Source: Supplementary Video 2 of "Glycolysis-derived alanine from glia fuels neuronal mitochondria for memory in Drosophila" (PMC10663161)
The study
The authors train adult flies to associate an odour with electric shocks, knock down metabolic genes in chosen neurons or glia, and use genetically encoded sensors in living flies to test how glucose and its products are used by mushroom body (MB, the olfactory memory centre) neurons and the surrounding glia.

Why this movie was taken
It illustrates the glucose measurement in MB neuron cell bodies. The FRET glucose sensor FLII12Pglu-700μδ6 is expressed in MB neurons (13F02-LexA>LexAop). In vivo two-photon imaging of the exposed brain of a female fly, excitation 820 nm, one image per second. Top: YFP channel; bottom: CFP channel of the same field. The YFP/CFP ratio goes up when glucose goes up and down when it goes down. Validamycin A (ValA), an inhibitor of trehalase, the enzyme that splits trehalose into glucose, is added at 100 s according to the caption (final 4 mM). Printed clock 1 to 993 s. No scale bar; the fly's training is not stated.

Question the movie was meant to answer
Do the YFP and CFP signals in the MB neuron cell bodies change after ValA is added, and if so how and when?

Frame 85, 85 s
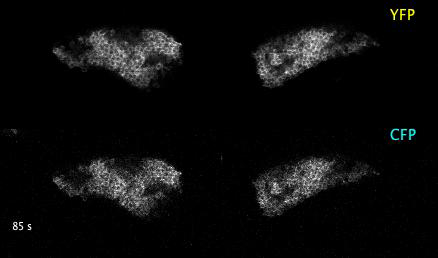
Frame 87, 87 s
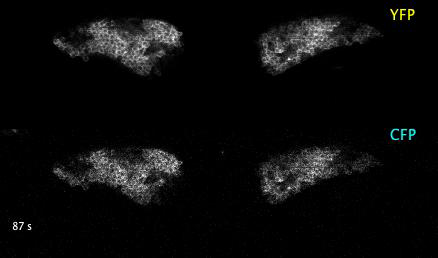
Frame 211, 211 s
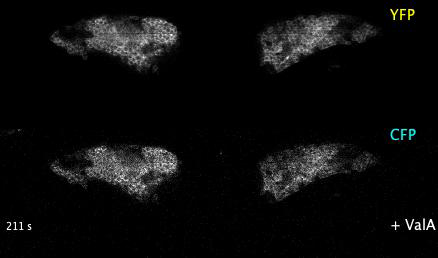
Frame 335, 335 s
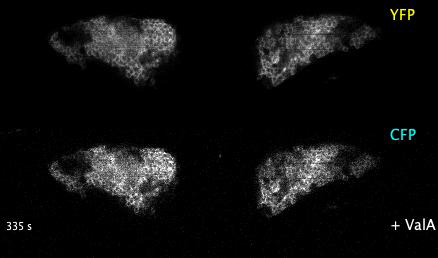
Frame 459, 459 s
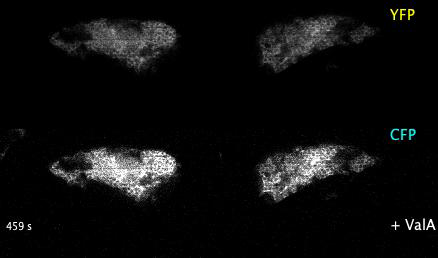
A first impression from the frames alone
Apparent glucose falls only after a lag of minutes, then steeply, then stops. The measured YFP/CFP ratio slides only 5-6% between 87 and 211 s. It falls steeply from about 250 s, is half down near 330 s and is nearly flat by 430-450 s. ValA as a trehalase inhibitor predicts the direction but not a threshold-like shape. Three causes fit: slow inhibitor access, a glial or extracellular sugar store that must run out first, or resting neuronal glucose above the sensor's sensitive range (affinity near 0.7 mM by its name). The second would be new physiology: a buffer holding neuronal glucose nearly constant for minutes and then failing abruptly. The movie cannot separate them.

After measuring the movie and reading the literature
Delayed, then steep, fall in the glucose-sensor signal
In one fly, after a blocker of sugar breakdown was added, the glucose signal in memory neurons only crept down for two to three minutes, then fell steeply and flattened; the paper's own graphs show the same kind of curve, and a nearly full sensor reading steadily used-up glucose could explain much of it.

The glucose signal in these mushroom body neurons behaves as the first reader said, in 2 of 2 hemispheres of one fly. The YFP/CFP ratio slides about 3.5% per minute until 250 s, steepens to 22-23% per minute at 320-380 s, reaches half at 331 and 329 s, and is nearly flat from 430-450 s. YFP falls while CFP rises, so sensor occupancy changes. All 36 measured tiles reach half between 315 and 345 s: the population falls together.

The start of the lag is less certain. The ratio drops 14% in one step at 72 s with a change of imaged plane, and nothing in the picture marks 100 s, the stated time of addition, whereas the glial movie shows an obvious disturbance then. The early slide was perhaps already under way before the label.

The cause is not tested by this movie. What can be said is that the shape does not require threshold-like physiology. If glucose is used at a nearly constant rate and the sensor starts almost full, the readout barely moves, then falls, then stops when the sensor is empty. That model fits both hemispheres to under 1% with no delay, and better than a delay followed by exponential decay from a plausible start. But a test added on review cuts against a firm conclusion: real delays up to about 60-90 s fit nearly as well, trading against a lower starting glucose, and if consumption has the high affinity expected of hexokinase (PMC3605549) the fit is poorer and nearly the same for any delay up to 120 s. Pure delays of 150 s or more fit worse. So sensor saturation probably accounts for most of the lag, with slow drug access a likely partner.

The low-affinity glial sensor falls steadily without acceleration (1 movie; also the mean traces), as the sensor account predicts, but in another cell type and fly. In that movie the glial signal has about half its range left when the neuronal signal reaches floor, which weakly disfavours a glial glucose store running out first. Trehalose and glycogen stores are unmeasured, and the training and nebu effects on the shoulder in Fig 7c show that glia can influence timing.

The curve is in the source paper: Figs 6d and 7c plot the slow start, fall and flattening in 8 of 8 groups by eye. The passages I read do not discuss the lag. The finding is real, already plotted, and most simply a sensor-plus-consumption effect with an unknown access delay. A low-affinity or calibrated sensor in the neurons, with a vehicle control, would settle it.

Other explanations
1. Slow inhibitor access or gradual loss of trehalase activity: about 28% as main cause, likely a contributor. For: drug is a 10 ul drop added to 90 ul with no pre-incubation; azide in Video 1 also moves its ratio only about 100 s after its nominal time; delays up to 60-90 s fit. Against: delays of 150 s or more fit clearly worse; 36 of 36 tiles reach half between 315 and 345 s with no significant depth trend (rho 0.33, p 0.17; -0.10, p 0.69), though a weak side-to-side trend exists (rho -0.46, p 0.046; -0.42, p 0.09). A common surface delay leaves no spatial trace.

2. A glial or extracellular store that must run out first: about 9%. For: in the paper, spaced training shortens the shoulder and nebu knockdown in cortex glia removes that effect (Fig 7c). Against: in Video 3 (1 fly) the glial signal keeps 69% of its range at 331 s and 52% at 429 s, when the neuronal signal is half down and at floor. Different fly and possible bleaching make this weak. Trehalose and glycogen were not measured.

3. Bleaching, focus or vehicle: about 3% for the whole curve. YFP and CFP go opposite ways and no focus event accompanies 250-430 s. The early slide may still be partly drift: fits with drift take 0.6-0.7 %/min, and sharpness and registration decline slowly.

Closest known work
PMC10663161 (source; opened): same assay and same curve shape as group means; lacks a discussion of the lag. What is left as new is only the reading of the lag, and that is unproven.
PMC3605549 (opened, passages): nearest outside paper. Stops glucose entry with a GLUT blocker and reads consumption from the FRET glucose sensor's fall, with hexokinase at Vmax. Differs: mammalian cells, transporter rather than trehalase block.
PMC13178545 (opened, passages): low-KD sensors can be saturated at baseline in fly tissue; other sensor (iNap1, NADPH).
PMC11612226, PMC12885480, PMC10209077 (opened by keyword): no validamycin glucose traces found.
Not readable here: the authors' ref 21 for this assay (I believe de Tredern et al. 2021; two ids recalled from memory failed) and Volkenhoff et al. 2018 (seen only as a citation).

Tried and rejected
Repeated frames: smallest frame difference 3.2 grey levels, no duplicates. Diffusion front inside the tissue: half-times nearly flat. Clipping as cause of the plateau: right side clips only 3-4% with the same curve. First-order decay without delay from an unlimited start: needs about 170-350 times half-saturation, not plausible. First-order pool feeding a first-order neuron: needs 65-140 times. Exponential fit to the glial trace: time constant beyond the record, so linear slopes used. My earlier statement that the shape speaks for no delay was too strong: the delay profile leaves 0 to about 60-90 s open.

